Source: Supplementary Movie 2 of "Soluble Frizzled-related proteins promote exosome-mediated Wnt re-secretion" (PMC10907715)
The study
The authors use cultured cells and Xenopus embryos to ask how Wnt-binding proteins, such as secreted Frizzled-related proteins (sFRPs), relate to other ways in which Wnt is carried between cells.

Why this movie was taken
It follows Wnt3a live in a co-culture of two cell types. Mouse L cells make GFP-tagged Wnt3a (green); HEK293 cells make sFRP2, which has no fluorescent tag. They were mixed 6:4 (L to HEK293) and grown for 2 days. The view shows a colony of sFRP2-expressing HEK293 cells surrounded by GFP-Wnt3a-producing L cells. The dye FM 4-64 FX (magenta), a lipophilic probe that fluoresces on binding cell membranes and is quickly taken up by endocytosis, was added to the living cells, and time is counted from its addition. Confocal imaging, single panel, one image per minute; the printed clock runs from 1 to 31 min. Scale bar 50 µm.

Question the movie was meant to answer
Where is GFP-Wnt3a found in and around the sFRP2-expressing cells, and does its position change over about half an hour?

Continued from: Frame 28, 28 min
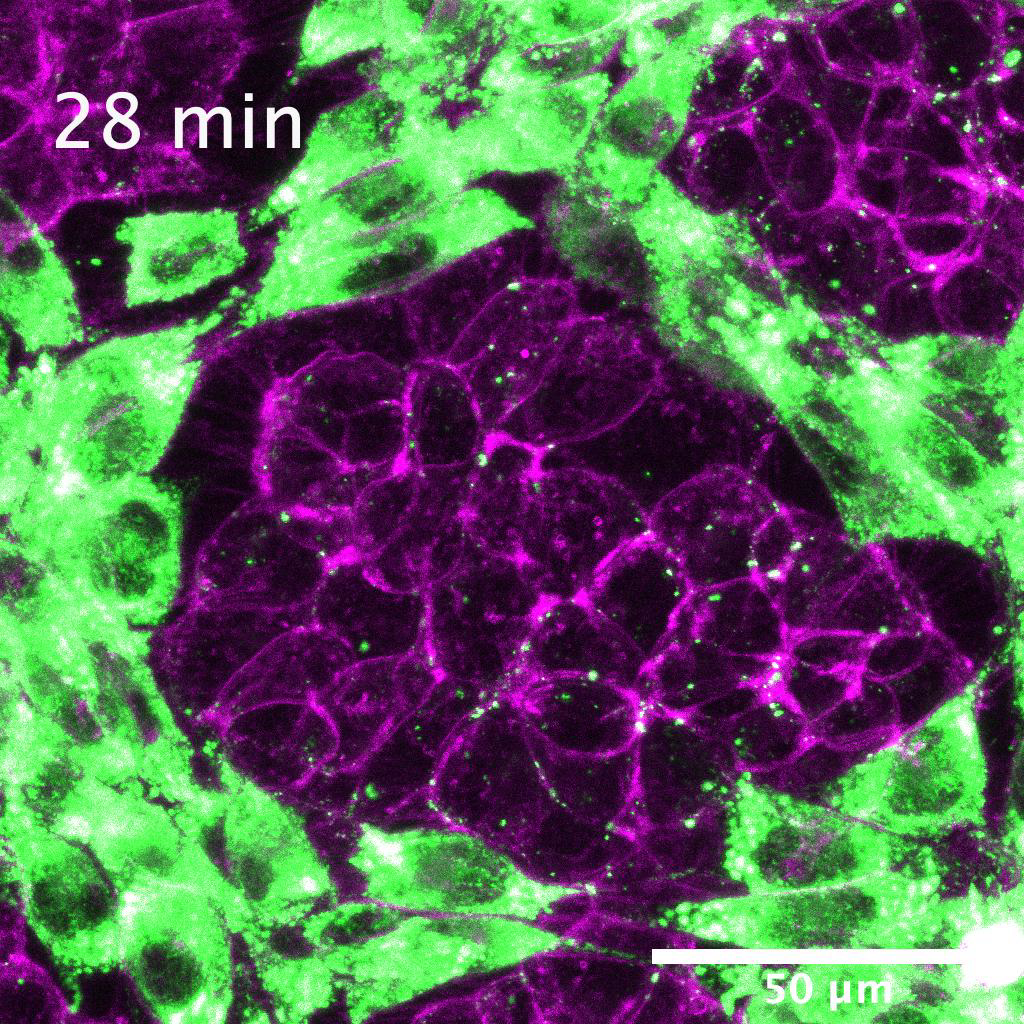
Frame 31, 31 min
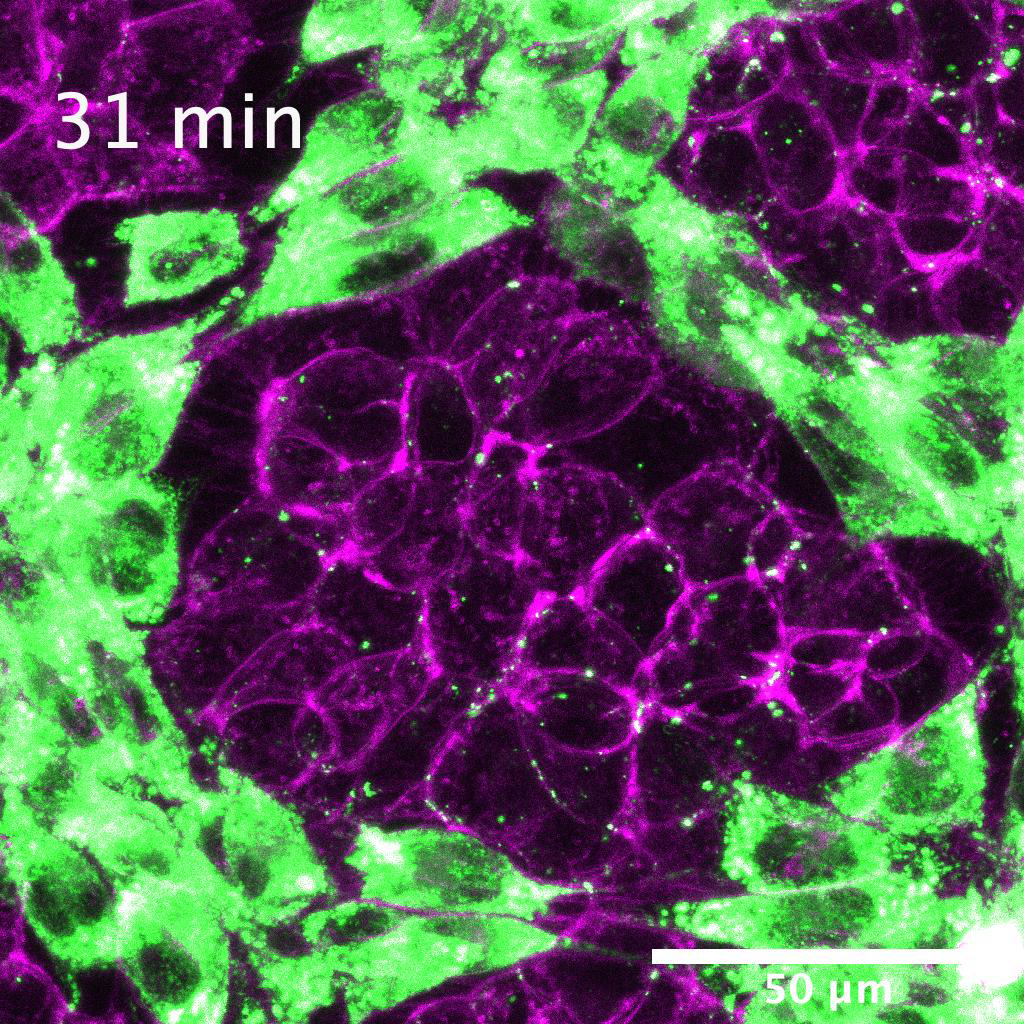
The sFRP2-expressing HEK293 cells end the recording with much of their visible GFP-Wnt3a still at cell borders, but with at least one punctum apparently internalised. In the central cell it remains about 2 µm inside the border and dye-positive at 31 min, about 15 min after it parted from the membrane, so this was not a brief flicker. Surface Wnt can therefore enter these cells, in small packets.

The beaded row between the large lower cells and the now nearly round deposit remain on FM 4-64-marked membrane. Half an hour of dye uptake has not been matched by bulk Wnt internalisation, which fits a retained, slowly exchanging pool. Without cells lacking sFRP2 in view, the movie cannot show that sFRP2 either holds Wnt there or promotes its entry.

Endocytic compartments keep moving or changing shape. The dye-marked ring near the colony's rim is clear at 29 and 30 min but not at 31, while the central ring dims to a small dot that stays in place. Several internal GFP puncta, including a close pair in a right-hand cell, stay dye-poor and nearly in place, so Wnt taken up earlier would still be mixing little with new endosomes.

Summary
L cells produce GFP-Wnt3a, and the enclosed HEK293 colony, which makes sFRP2 but no tagged Wnt, displays it as puncta. Most of this transfer happened before recording, during the two-day co-culture, since puncta are already deep in the colony at 1 min. FM 4-64 spread through the clefts and outlined the HEK293 cells by about 5 min, then kept strengthening. Dye-positive dots became clearer inside cells at 7 to 8 min and increased by 12 min, consistent with endocytosis. Dot numbers need care because the field drifted by about 1 µm at 5 to 9 min and again at 22 to 24 min, returning each time. Interior dye stayed high after the second return, so much of the gain is probably real.

GFP-Wnt3a did not follow the dye inward in bulk, but at least one punctum did enter. It sat on the dyed border of a central HEK293 cell through 15 min, was about 1.3 µm inside at 16 min and about 2 µm inside by 19 to 20 min, and stayed there, dye-positive, to 31 min. Meanwhile beaded rows and a large deposit stayed on dye-marked borders, the deposit turning and rounding up, while many internal puncta remained dye-poor. The HEK293 cells therefore appear to hold a slowly exchanging Wnt pool at their surfaces and to internalise it a little at a time. sFRP2, proteoglycans or receptors could anchor it, but none was visible here.

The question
GFP-Wnt3a fills the L cells and appears as puncta in the sFRP2-expressing colony, many along HEK293 borders and some inside cells. Most border deposits kept their place over half an hour, but one bright punctum changed from border to interior between 15 and 20 min.

The movie therefore answers yes to a change of position, for a minority of puncta. The internalised punctum stayed inside when the field shifted again at 22 to 24 min, which argues against a focus effect, although movement of the border may have contributed. Confocal resolution cannot separate extracellular Wnt from endosomes just below the membrane, and drift prevents reliable tracking of small puncta, so the fraction internalised is unknown. Stable rows could hide balanced arrival and loss. Without sFRP2-negative cells, the role of sFRP2 remains untested.

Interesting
First, the punctum that enters keeps its dye, while other internal puncta stay dye-poor for half an hour. Newly internalised Wnt may travel with dyed plasma membrane, and the others may sit in older endosomes or lysosomes poorly reached by it. I am fairly sure of the displacement and less sure of the compartments. Rab5, Rab7 and LAMP1 markers, a longer dye chase and surface-only anti-GFP labelling could test this.

Second, Wnt is uneven among borders: the beaded rows between the large lower cells contrast with well-dyed borders on the left that carry little GFP. Local differences in anchors or sFRP2 could explain this. In Xenopus embryos, Wnt8 and the sFRP Frzb prefer different heparan sulfate clusters, only one of which is frequently internalised [PMC7371957]; a similar division here is a guess. Staining for heparan sulfate and sFRP2, with heparinase treatment, would test it.

Third, Wnt puncta do not simply decline away from the L cells. At 31 min their density is no lower 14 to 28 µm into the colony than at the rim. Capture between cells may matter more than distance from the source, and sFRP2 could help Wnt spread, since it partly dissociates Wnt3a complexes in culture and widens Wnt's range in Xenopus embryos [PMC6179999]. Confidence is moderate, because the rim may be thin or out of focus; z-stacks and a culture without sFRP2 would help.

